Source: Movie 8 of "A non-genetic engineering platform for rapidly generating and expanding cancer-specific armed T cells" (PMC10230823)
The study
The authors culture human blood mononuclear cells with IL-2 and a bispecific antibody (BsAb). One end binds CD3 on T cells and the other binds PSMA, a prostate cancer surface antigen. T cells carrying the antibody are called BsAb-armed T cells. The authors test how they behave with cancer cells.

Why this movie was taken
It is one of a set filming T cells with either of two human prostate cancer lines, LNCaP (PSMA-positive) or PC-3 (generally regarded as PSMA-negative; the paper's text does not state this). Here T cells armed with the scFv-Fab form of the antibody are co-cultured with PC-3. Other movies use T cells cultured with an ordinary anti-CD3 antibody, or other BsAb forms. Single greyscale transmitted-light view; no fluorescent marker is described. Cancer cells were plated 24 h before T cells were added, at 2 T cells per cancer cell. Methods give one image every 5 min for 10 h, but the file has about 181 distinct frames, so its exact duration is uncertain. No clock or scale bar is visible in the frames seen.

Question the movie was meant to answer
How do these armed T cells move and interact with PC-3 cells, and what happens to the PC-3 cells over time?

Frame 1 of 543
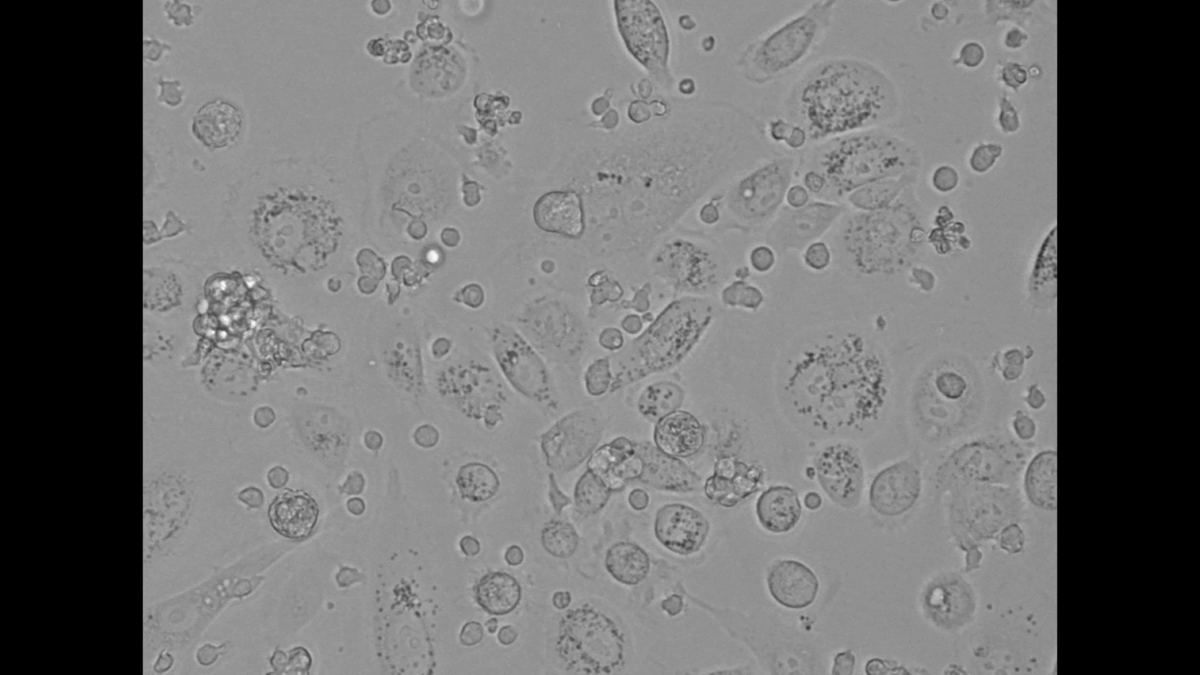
Two human cell populations share this dish: PC-3 prostate cancer cells, attached to the plastic, and the much smaller armed T cells added over them. A T cell normally crawls over a potential target, its receptors sampling the surface, and stops to build a killing synapse only if CD3 signalling is triggered strongly enough. It can then deliver perforin and granzymes. The bispecific antibody bypasses the T cell's own specificity by linking CD3 to PSMA. PC-3 is generally regarded as PSMA-negative, so the antibody's tumour arm should find little to hold, and this co-culture probably tests whether armed T cells spare such cells.

At the start, most PC-3 cells look intact, many spread thin with a visible nucleus ringed by dark granules, probably lysosomes or lipid droplets; others are rounded, perhaps loosely attached, dividing or stressed. The T cells are mostly dispersed, in the gaps as well as against cancer cells. Some are round, while others are drawn out with a pointed end, the polarised shape of crawling lymphocytes. A few touch PC-3 cells, but one frame cannot separate passing contact from a synapse. Several blistered, grape-like clusters are probably cells already dying, so some death predates the filming and cannot be credited to attacks seen later.

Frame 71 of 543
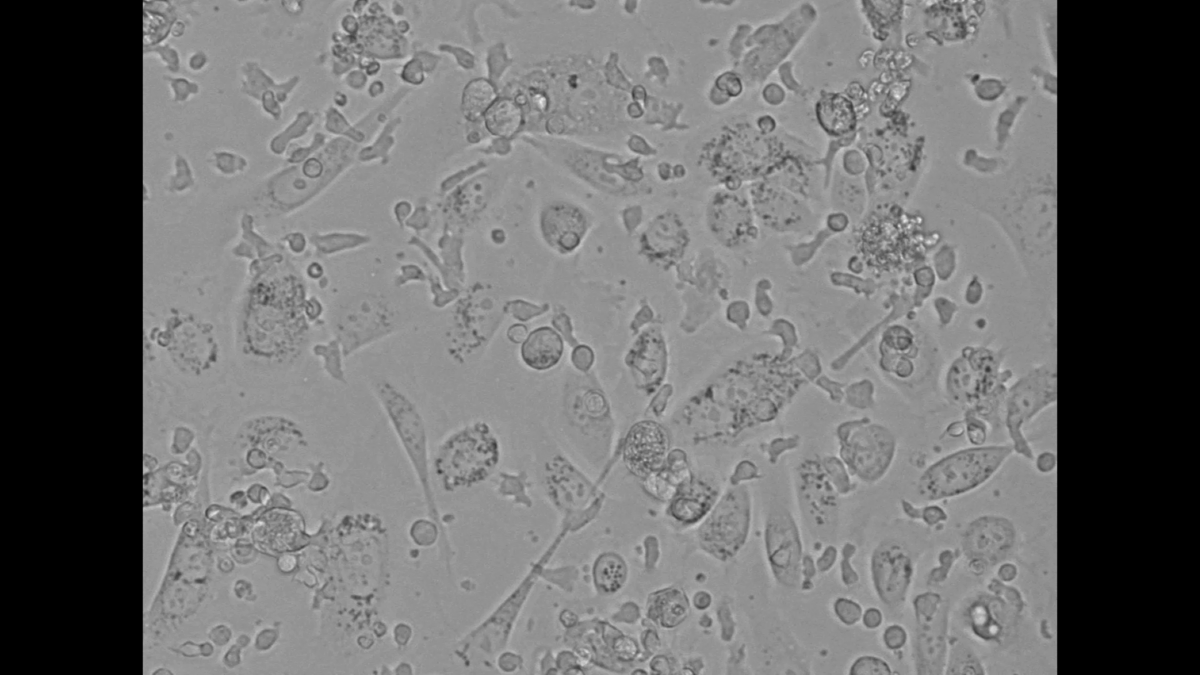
The armed T cells have shifted from mostly compact, round cells to crawling ones. Many are now drawn out or lobed, the shape produced when actin pushes the front and myosin pulls in the rear. More occupy the field, probably through settling and migration. They touch many PC-3 cells but also fill the gaps between them, so recruitment to targets is not general; this looks more like searching than stable synapses.

The PC-3 population remains active. Some cells stretch into long spindles, and one granular cell rounds up, pinches into two lobes and spreads again as two neighbouring daughters, completing division with T cells nearby. Rounding alone is therefore not a sign of killing here.

Some death is probably continuing: at least two large blistered bodies appear partway through, resembling apoptotic blebbing. Older debris mingles with them and no clear preceding T-cell attack is visible, so antibody-driven killing, nonspecific killing and spontaneous death cannot be separated. Most PC-3 cells still look intact.

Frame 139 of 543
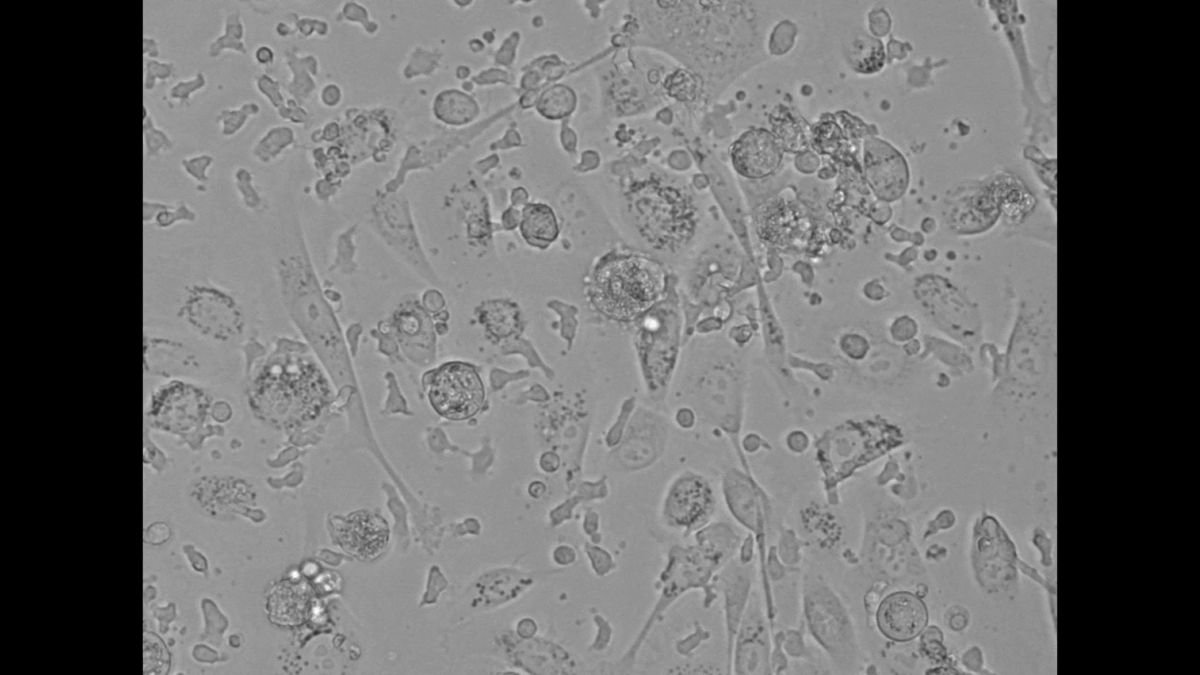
One PC-3 cell now appears to die from a well-spread state. A large granular cell near the middle of the field stays attached early in the interval, then abruptly gives way to a tightly contracted, blistered body in the same place. It later becomes a rounder granular body with a finer fringe. This sequence fits apoptosis: in other cells, caspases activate ROCK1, and actomyosin contraction then drives blebbing. The later smoothing may reflect loss of membrane integrity.

T cells touch this cell's margin beforehand, but contact is intermittent and no lasting cluster forms before the collapse. A brief lethal hit remains possible, as do bystander cytokines or spontaneous death; PSMA-directed killing is not shown.

Elsewhere, T cells remain dispersed and polarised, still apparently searching. Most PC-3 cells stay spread, including long spindles threading between neighbours, so death remains patchy. A newly rounded, coarse-textured PC-3 cell could be entering division or dying.

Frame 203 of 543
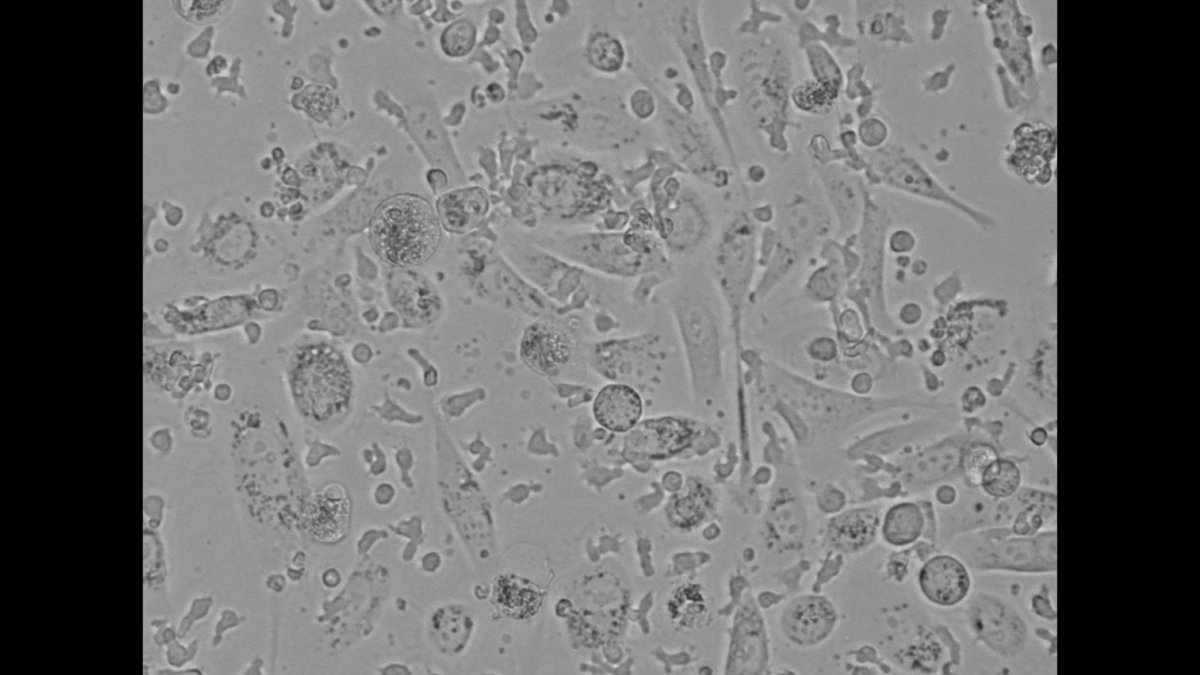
PC-3 cells are dividing while dead ones swell and detach. The coarse-textured rounded cell noted earlier blisters briefly, then splits into two bodies that end as neighbouring attached cells, one a spindle, so it most likely divided; its blebs fit cortical activity during cytokinesis better than death. A smooth sphere near the right edge becomes two equal, touching spheres, each with about half its volume, as in cytokinesis. On the left, an oval cell that had pulled in its tail also becomes a pair, and at least one half respreads as a spindle.

The corpse from the previous note loses its fringe, swells into a smooth-edged granular sphere and drifts away to the left. A second granular body raises a clear membrane balloon before leaving its site, and another shrunken cell drifts in carrying a very large, thin bubble. Such ballooning suggests a failing membrane letting water in, as in secondary necrosis, although gasdermin pores could produce a similar shape.

T cells remain polarised and scattered beside dying and dividing cells alike, so killing by them remains unproven.

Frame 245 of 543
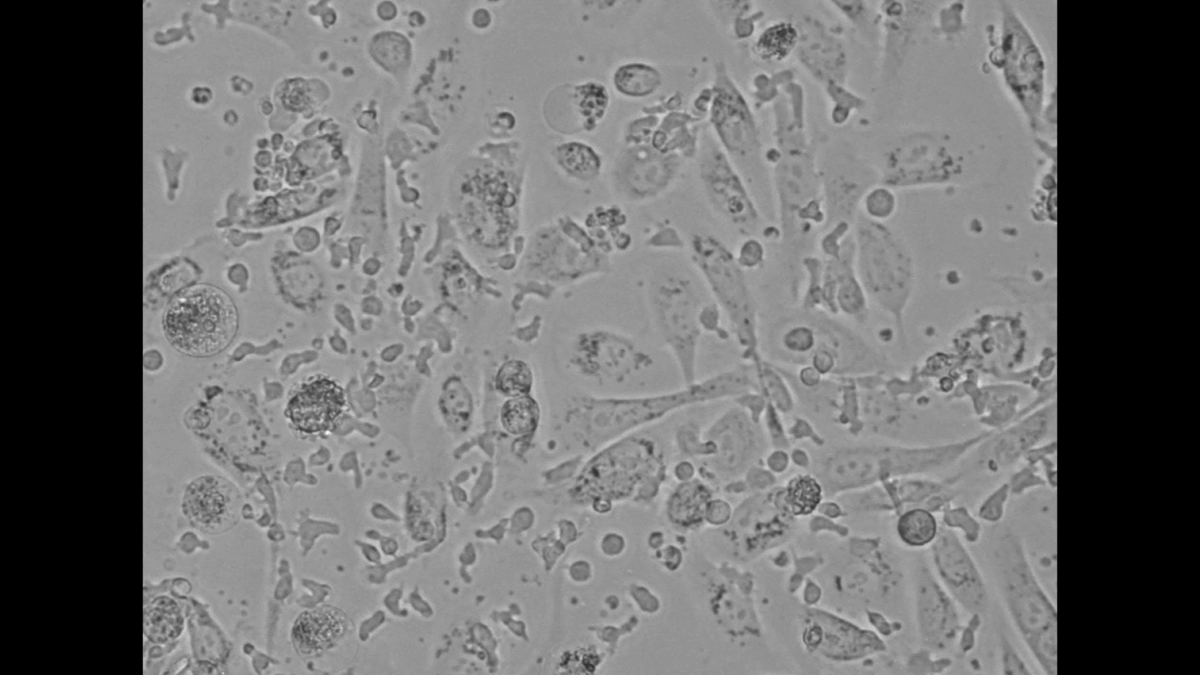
Death among PC-3 cells is continuing alongside division. The large granular oval cell left of centre stays attached for most of the interval, narrows, then abruptly contracts into a dense, blistered body, a second clear apoptosis-like collapse from an attached state. Several T cells crawl along its edge beforehand and one still presses against it afterwards. That fits a lethal hit slightly better than the earlier case, but polarised T cells pass many cells that survive, so cause is unproven.

A corpse already shrunken near the centre raises a clear membrane balloon, swells and drifts off, extending the pattern of probable secondary necrosis.

Toward the lower right, a smooth round PC-3 cell becomes two equal round cells that then seem to flatten, most likely a completed division. Another rounded cell near the centre also becomes two bodies but has not respread, so delayed division or fragmentation are both possible.

A knot of small round cells, probably T cells, persists beside one upper-left PC-3 cell, which remains attached: lasting proximity does not quickly kill here.

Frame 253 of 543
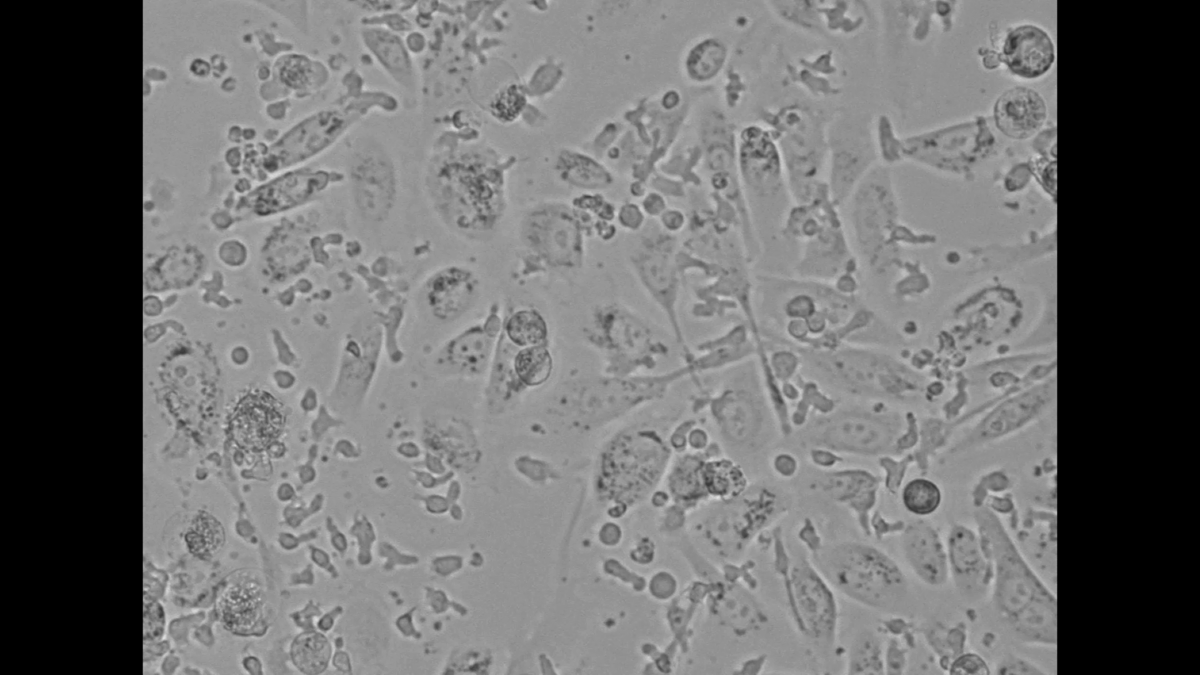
A PC-3 cell at the upper-right edge of the field gives up its spread shape: the attached spindle shortens, then rounds into a dense, fairly smooth sphere within a few frames. The smooth outline fits mitotic rounding, in which adhesions are released and cortical tension rises. Small round bodies and a strand cling to one side, so early death with blebbing is also possible; division or persistent blistering would decide.

The cell beside the upper-left T-cell knot does the opposite, stretching into a spindle parallel to its neighbour. Prolonged contact has therefore left it attached and able to remodel its shape, against effective killing at this site.

Existing corpses continue to deteriorate. The recently collapsed cell on the left shows coarser blisters along its edge, and a lower-left one raises a thin balloon around a shrunken core. The large swollen sphere drifts from view. The paired rounded bodies still have not respread, leaving their origin unresolved. T cells remain polarised and dispersed.

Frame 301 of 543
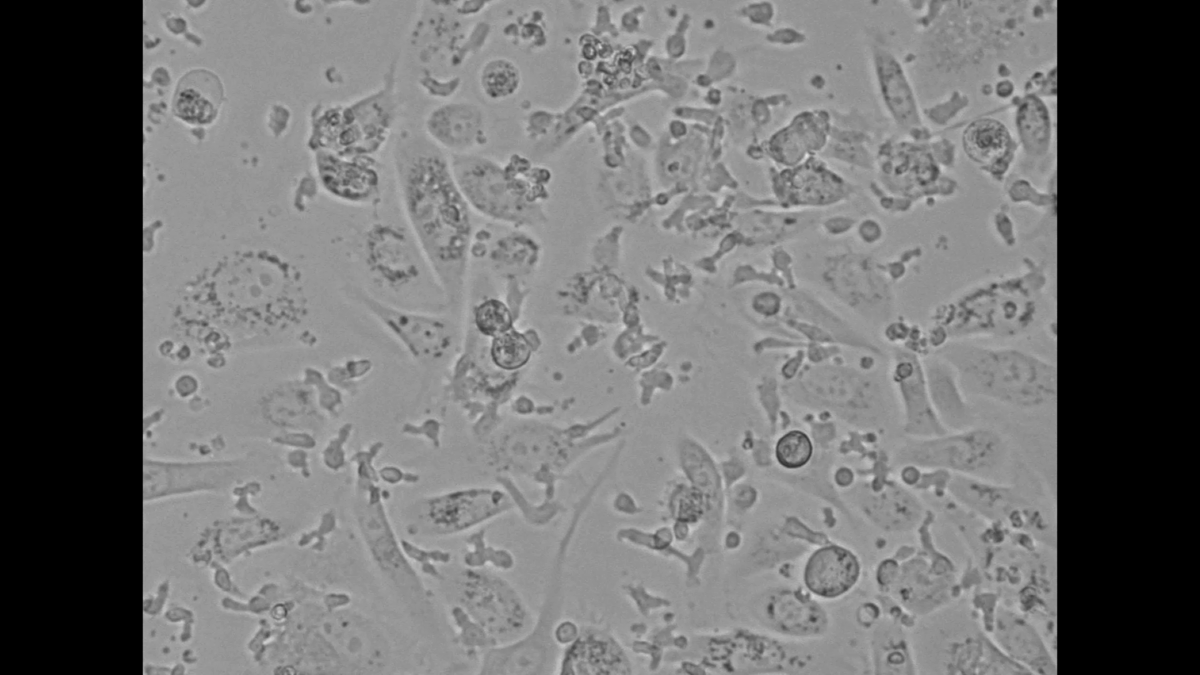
PC-3 cells are still completing mitosis among searching T cells. The sphere at the upper-right edge, left undecided earlier, becomes two touching, nearly equal bodies, so its rounding was most likely mitotic. Just inward from it, another cell rounds up smoothly and begins to pinch by the end, as in early cytokinesis, and a large smooth cell newly rounded at lower right may also be entering mitosis.

The two PC-3 cells at the upper-left knot show how little contact predicts death. The lower one shortens from a spindle to a pear-shaped, then oval, cell, and both end pressed together with round bodies over or between them. Neither breaks into blisters, although their coarser look could mean stress.

The paired round bodies near the centre remain round, lying over or perhaps inside a granular, spread PC-3 cell; dying cells on a neighbour or cell-in-cell engulfment would fit better than normal division. A small smooth sphere right of centre neither divides nor respreads.

The left-hand corpse drifts from view, while a blistered cluster appears beside a spread cell near the top. T cells stay polarised and dispersed.

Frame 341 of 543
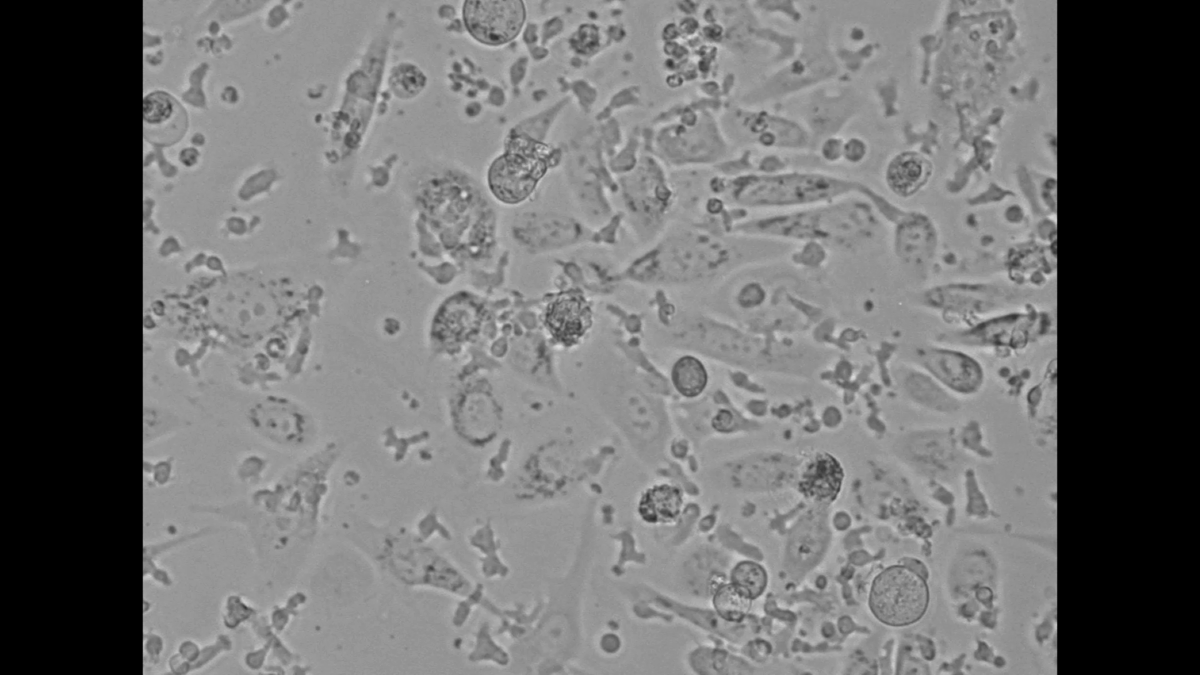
Another attached PC-3 cell dies, this time the one carrying the paired round bodies. It stays spread beneath or around them, then contracts into a dense, blistered mass while clear spheres bulge beside it. Apoptotic collapse fits, and releasing engulfed cells or shedding neighbours from its surface could both look like this. T cells lie nearby, but no lasting cluster precedes the change.

Other rounded cells divide. The upper-right cell that had begun to pinch separates into two spheres, then both flatten into attached cells with visible nuclei, a completed division with T cells around it. The smooth lower-right cell also blebs and cleaves into two nearly equal bodies, but one looks glassy and neither respreads, so its daughters may be stalled or dying. The cell with a bleb-like cluster at its edge rounds smoothly, and its fate is open.

At the former T-cell knot, the upper cell pulls free into a spindle, while the lower one rounds, lengthens and rounds again. Their survival argues against contact alone being lethal. The blistered cluster near the top loosens, and T cells remain polarised and dispersed.

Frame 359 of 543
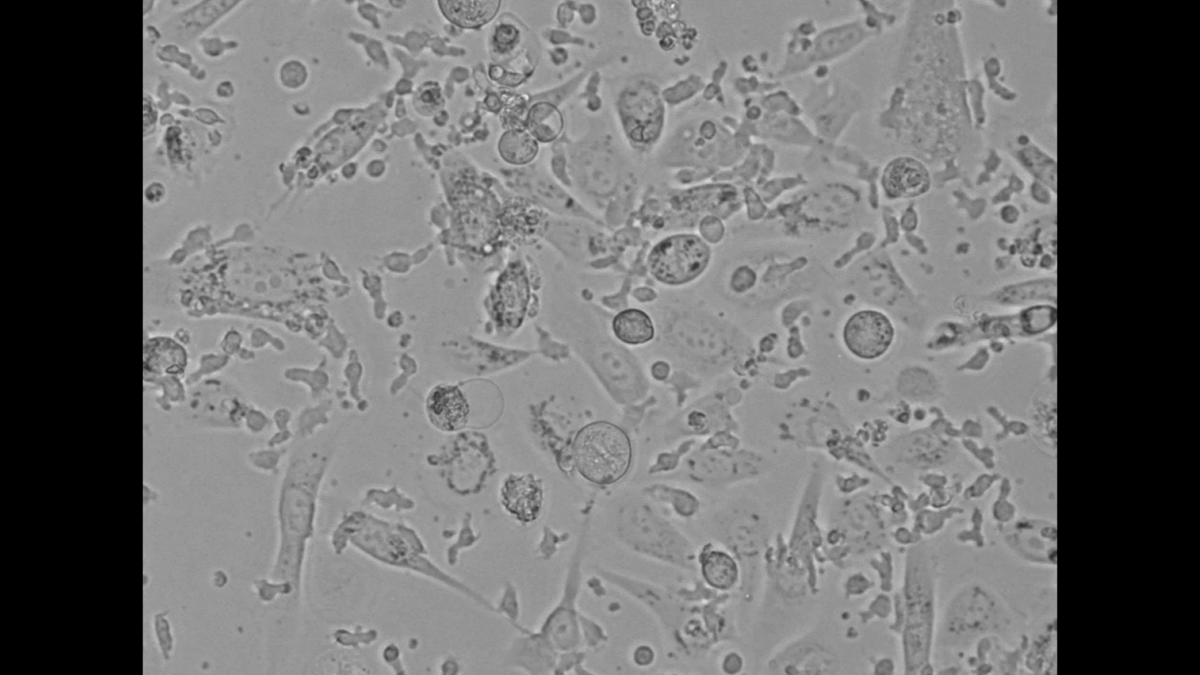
The corpse that collapsed centrally in the last interval now moves into what is probably secondary necrosis. It raises a small clear balloon that grows into a very thin membrane wider than the cell body, then drifts away past neighbours that stay attached, so it has lost its grip on the dish. Another blistered body travels in from above and comes to rest against the large granular PC-3 cell, which stays intact: a corpse beside a living cell need not have died there.

The smooth round cell with a bleb-like cluster at its edge, in the upper part of the field, becomes two touching, nearly equal smooth spheres, most likely by cytokinesis. The large lower-right sphere drifts towards the centre without cleaving so far, which leaves mitosis and arrest both possible.

Two attached PC-3 cells retract. One near the centre contracts to a smooth oval, trailing a thin strand, probably a retraction fibre; another, at right, becomes a smooth sphere. Neither blisters, so mitotic entry and stress-induced detachment both remain possible.

T cells stay polarised and scattered, with no lasting cluster before either rounding. I see no clear new apoptotic collapse of an attached cell.

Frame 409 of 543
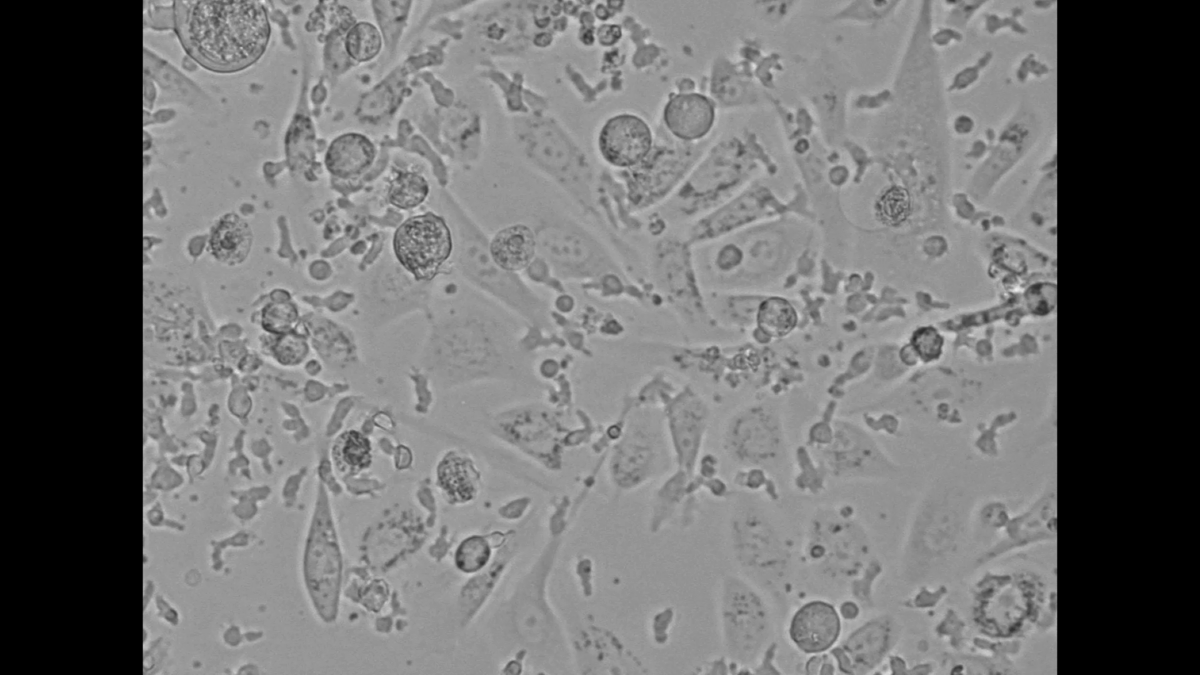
Division is the main event among PC-3 cells here. The large drifting sphere lengthens, splits into two equal smooth spheres and, within about nine recorded images, both flatten onto previously bare dish, a complete division from a freely drifting cell. The smooth oval near the centre also pinches into two small equal bodies, and a large sphere at the top edge becomes a touching pair. Lower left, a tethered spindle rounds, with old blistered debris beside it, and for several images two overlapping spheres lie there, probably another cleavage, before a single small round body is clear.

The large granular cell upper left of centre, which had survived a corpse resting against it, abruptly contracts and blisters, then ends as a compact, nearly round body. Its smaller granular neighbour contracts earlier. Small round bodies lie along the larger cell beforehand, but no lasting T-cell cluster forms. Apoptosis would look like this, but so would a strongly blebbing mitotic rounding.

The ballooned corpse to the left keeps its thin membrane for much of the interval, then ends as a dense core with folded scraps, consistent with rupture in late secondary necrosis. T cells remain dispersed and polarised.

